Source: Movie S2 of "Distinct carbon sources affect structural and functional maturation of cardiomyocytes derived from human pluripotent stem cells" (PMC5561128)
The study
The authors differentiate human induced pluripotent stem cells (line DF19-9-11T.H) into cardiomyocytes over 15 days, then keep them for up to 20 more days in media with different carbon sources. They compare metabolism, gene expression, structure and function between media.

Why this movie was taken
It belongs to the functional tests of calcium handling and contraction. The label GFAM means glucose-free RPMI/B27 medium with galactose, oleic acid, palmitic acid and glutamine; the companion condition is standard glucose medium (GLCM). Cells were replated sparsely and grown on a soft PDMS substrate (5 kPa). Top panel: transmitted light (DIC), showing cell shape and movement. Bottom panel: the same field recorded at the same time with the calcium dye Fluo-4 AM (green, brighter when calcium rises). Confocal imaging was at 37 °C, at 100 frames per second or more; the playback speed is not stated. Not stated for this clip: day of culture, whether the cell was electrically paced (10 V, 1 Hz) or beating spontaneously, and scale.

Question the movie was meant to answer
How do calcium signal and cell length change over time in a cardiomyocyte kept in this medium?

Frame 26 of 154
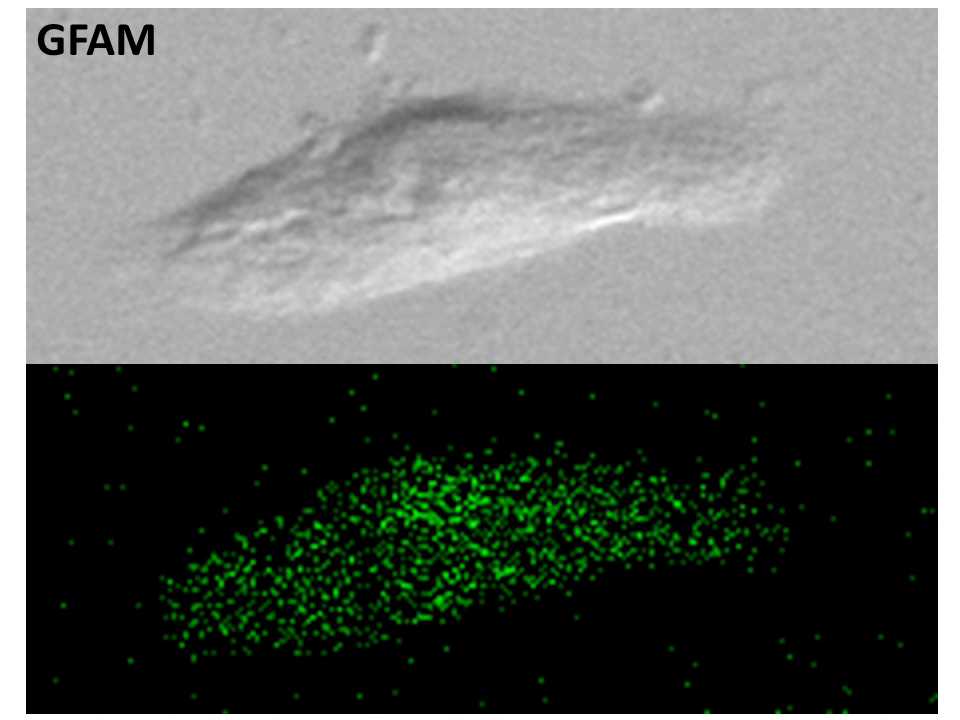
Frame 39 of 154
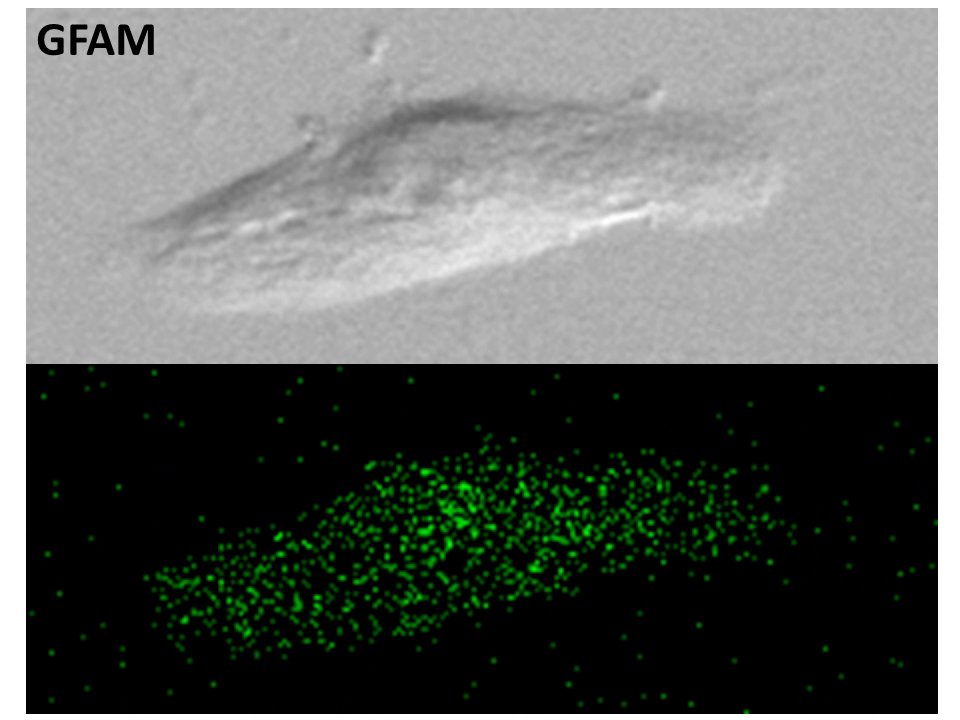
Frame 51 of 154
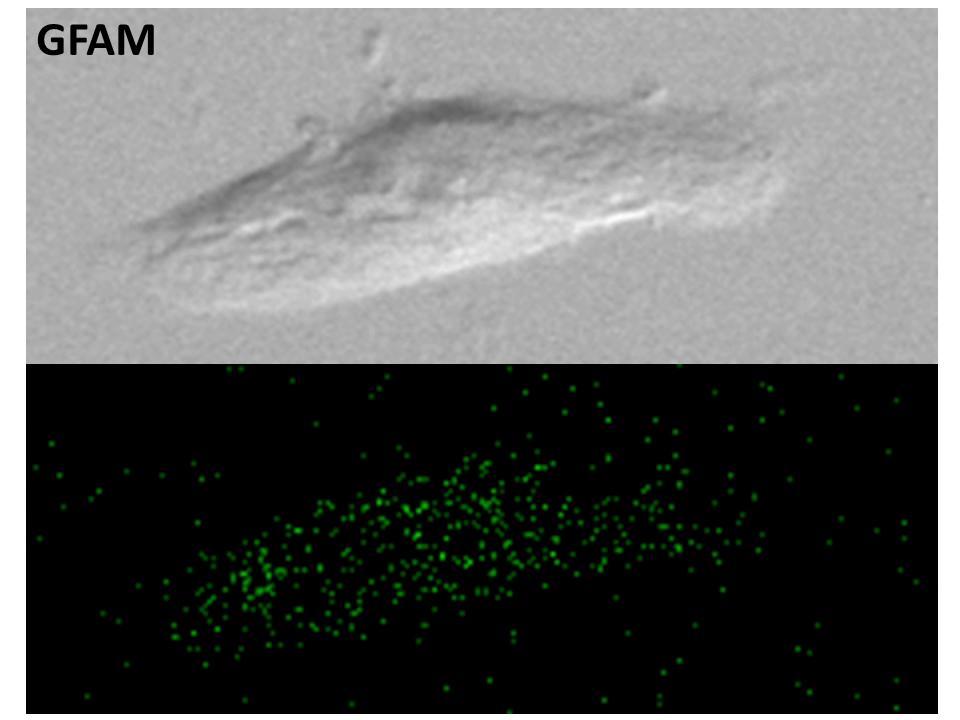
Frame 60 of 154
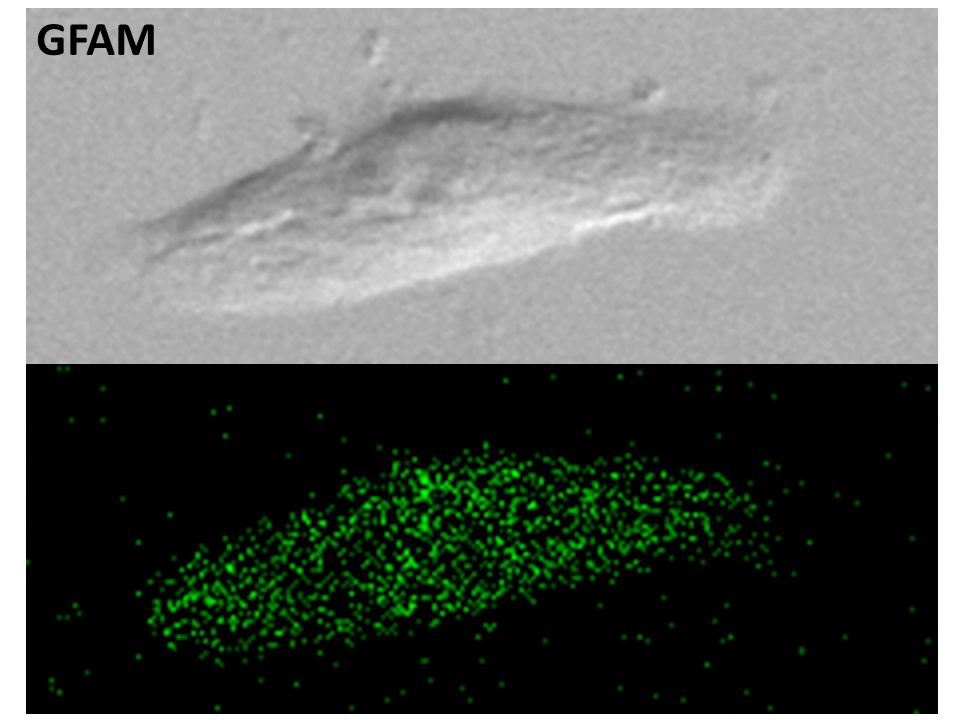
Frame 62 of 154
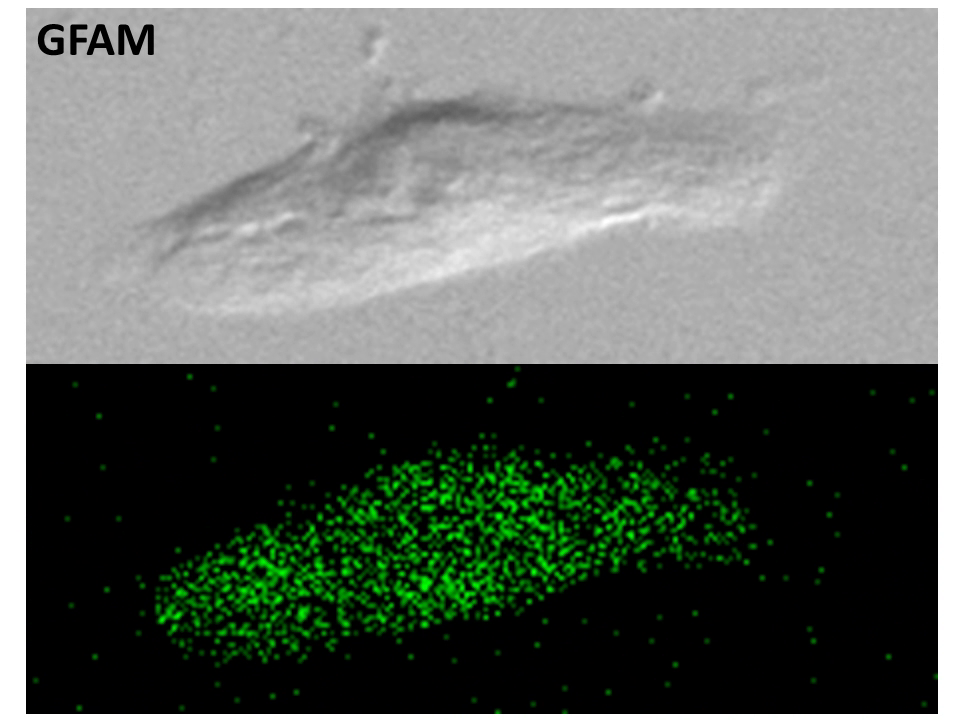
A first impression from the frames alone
Calcium decay stalls at a raised level while length is nearly recovered. Fluo-4 falls to about 40% of its beat amplitude. It then stays at about 40-45%, with no net fall up to the end of the recorded beat, although well over four fifths of the shortening is undone. Ordinary clearance by SERCA and the sodium-calcium exchanger should keep declining, even if slowly. A flat tail means removal is balanced by continuing influx, leak or release. Possible causes are a long action potential plateau with persistent L-type current, exchanger near equilibrium, low SERCA, or leaky ryanodine receptors, perhaps in a cell oxidising fatty acids. High-affinity dye and the steep force-calcium relation can explain why tension is low at this signal, but they do not by themselves explain why the fall stops. The recording ends inside the tail, so its real length is unknown.

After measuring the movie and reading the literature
Calcium fall pauses as heart cell relaxes
In the single recorded beat of one heart muscle cell kept without glucose, the calcium glow drops quickly and then hangs at about 40% of its rise while the cell is almost 90% relaxed; the clip ends there, so whether and when the calcium finished falling, and why it paused, is unknown.

What cannot be tested comes first. The movie holds one beat of one cell, looped three times. It has no voltage trace, frame interval, drug or frame after the pause. The cause is therefore open.

The observation stands for that one beat. Fluo-4 rises within three or four frames, falls quickly, then hangs at 40-45% of its rise from about frame 35 to the end. A decay to an offset fits far better than a decay to zero, in the whole cell and in four of four quarters. By then 88-93% of the shortening is undone. In the one other movie, a glucose-medium cell, the same measurement returns to baseline; it is a rounder cell and not a matched control.

Three measurements weaken the finding. Calcium is still falling slowly until frame 38-39, so the flat part lasts only about ten frames. The fall stops as cell and debris shift together by about two pixels; a step fits worse than a gradual turn, but a change of focus is not excluded. And the level varies with display threshold, from 0.22 to 0.54, and from left to right of the cell.

I favour, at about 45%, a shoulder during the action potential plateau whose ending is cut off. Two of two published GFAM calcium curves bend: day 10 pauses near 60% and then falls, day 20 bends near 40% and falls. Action potentials in this medium are long and square. At 12 ms per frame, the best match to the early decay, the clip would end before repolarisation.

Several results oppose this. Neither published curve ends near 40%. No interval reproduces the whole day-20 curve, and at 12 ms the movie exceeds it by up to a third of the amplitude. Mean half-decay, shortening time and time to peak imply roughly 17-30 ms per frame, so that the clip would outlast the mean action potential. And across media the longer action potential goes with the faster calcium decay. Weak uptake, leak, late release or a dye effect remain possible.

The authors plot the bend but, in the passages read, describe only faster kinetics. The nearest paper I opened shows calcium reaching its resting level only after repolarisation in similar cells. What remains new is small: a flat segment next to nearly recovered length, in one beat. The uncut recording with time stamps and a voltage dye would decide it.

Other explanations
1. Slow uptake, leaky ryanodine receptors or late release particular to this cell (about 0.2). For: late signal is above the published curve; late calcium sparks slow decline in rabbit myocytes (PMC5796647); uneven level. Against: fast early decay; higher ATP2A2 and RYR2 expression reported for GFAM cultures, though not for this cell. Sparks cannot be resolved in this noise, so untested.
2. Stage, substrate or focus shift hiding a continuing slow fall (about 0.15). For: the fall stops as cell and debris move about 2 px. Against: line plus step at frames 40-41 fits worse than a hinge (AIC -149 against -165), although a step at 44 reaches -154; the signal is already above 0.4 before the shift. Focus itself was not measured well enough to exclude this for the last ten frames.
3. Dye, compartment or display effect (about 0.15). For: the level is uneven and depends on threshold. Against: Movie S1, probably recorded the same way, returns to zero; slopes over frames 35-49 are within about 2 SE of zero in 4 of 4 quarters; saturation alone cannot stop a fall. No calcium-insensitive dye exists here.
4. Early afterdepolarisation or second release (about 0.05). For: signal goes from 0.40 to 0.44-0.48 after frame 39. Against: shortening shows only a wobble of about 2 percentage points.
5. Fatty-acid oxidation or the medium as the cause: 1 cell per medium cannot test it.

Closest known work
Nearest: PMC6078349 (opened passages): simultaneous patch clamp and calcium in hiPSC-CMs; calcium reaches its diastolic level only after repolarisation, CaT90 exceeds APD90, durations correlate, and in plateau-phase afterdepolarisations calcium follows the voltage shape. Same: calcium stays raised while the cell is depolarised. Differs: voltage measured; no GFAM medium; no length record in the passages read. Left as new: only a flat 40% segment beside 88-93% recovered length in 1 beat of 1 GFAM cell.
PMC6695920 (opened passages): longer APD50 goes with longer calcium decay in hiPSC-CMs; no flat pause in the passages read.
PMC5796647 (opened passages): late calcium sparks in the plateau slow decline in rabbit myocytes; slowed, not stopped.
PMC8277015 (abstract passage only): porcine transients can have two components, unlike human.
PMC10882819 (opened passage): muscle shortening releases extra calcium and prolongs the decline; not tested here.
PMC11591732 (opened passages): failing human cell model with prolonged transients; no pause in the passages found.
PMC5723014 (not opened, abstract in search): relaxation time is not directly determined by calcium decline in normal myocardium.

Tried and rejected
Loop artefact: frames 35-49 are unique; only frame 50 duplicates 49. Display clipping: six thresholds and a photon-count linearisation keep the flat part but not its level. Background rise: out-of-cell signal stays at 0.6-1.0. Field-shift step: fits worse than a hinge, but not fully excluded. Second contraction: the first correlation tracker suggested one at the left edge; least-squares tracking shows mostly a common drift. Absolute timing from the figures failed: intervals of 8 to about 30 ms come from different features, the GLCM movie fits near 33 ms, and the a check GFAM fit was poor (rms at best 0.23), partly because its onset alignment suits the slower published upstroke badly.

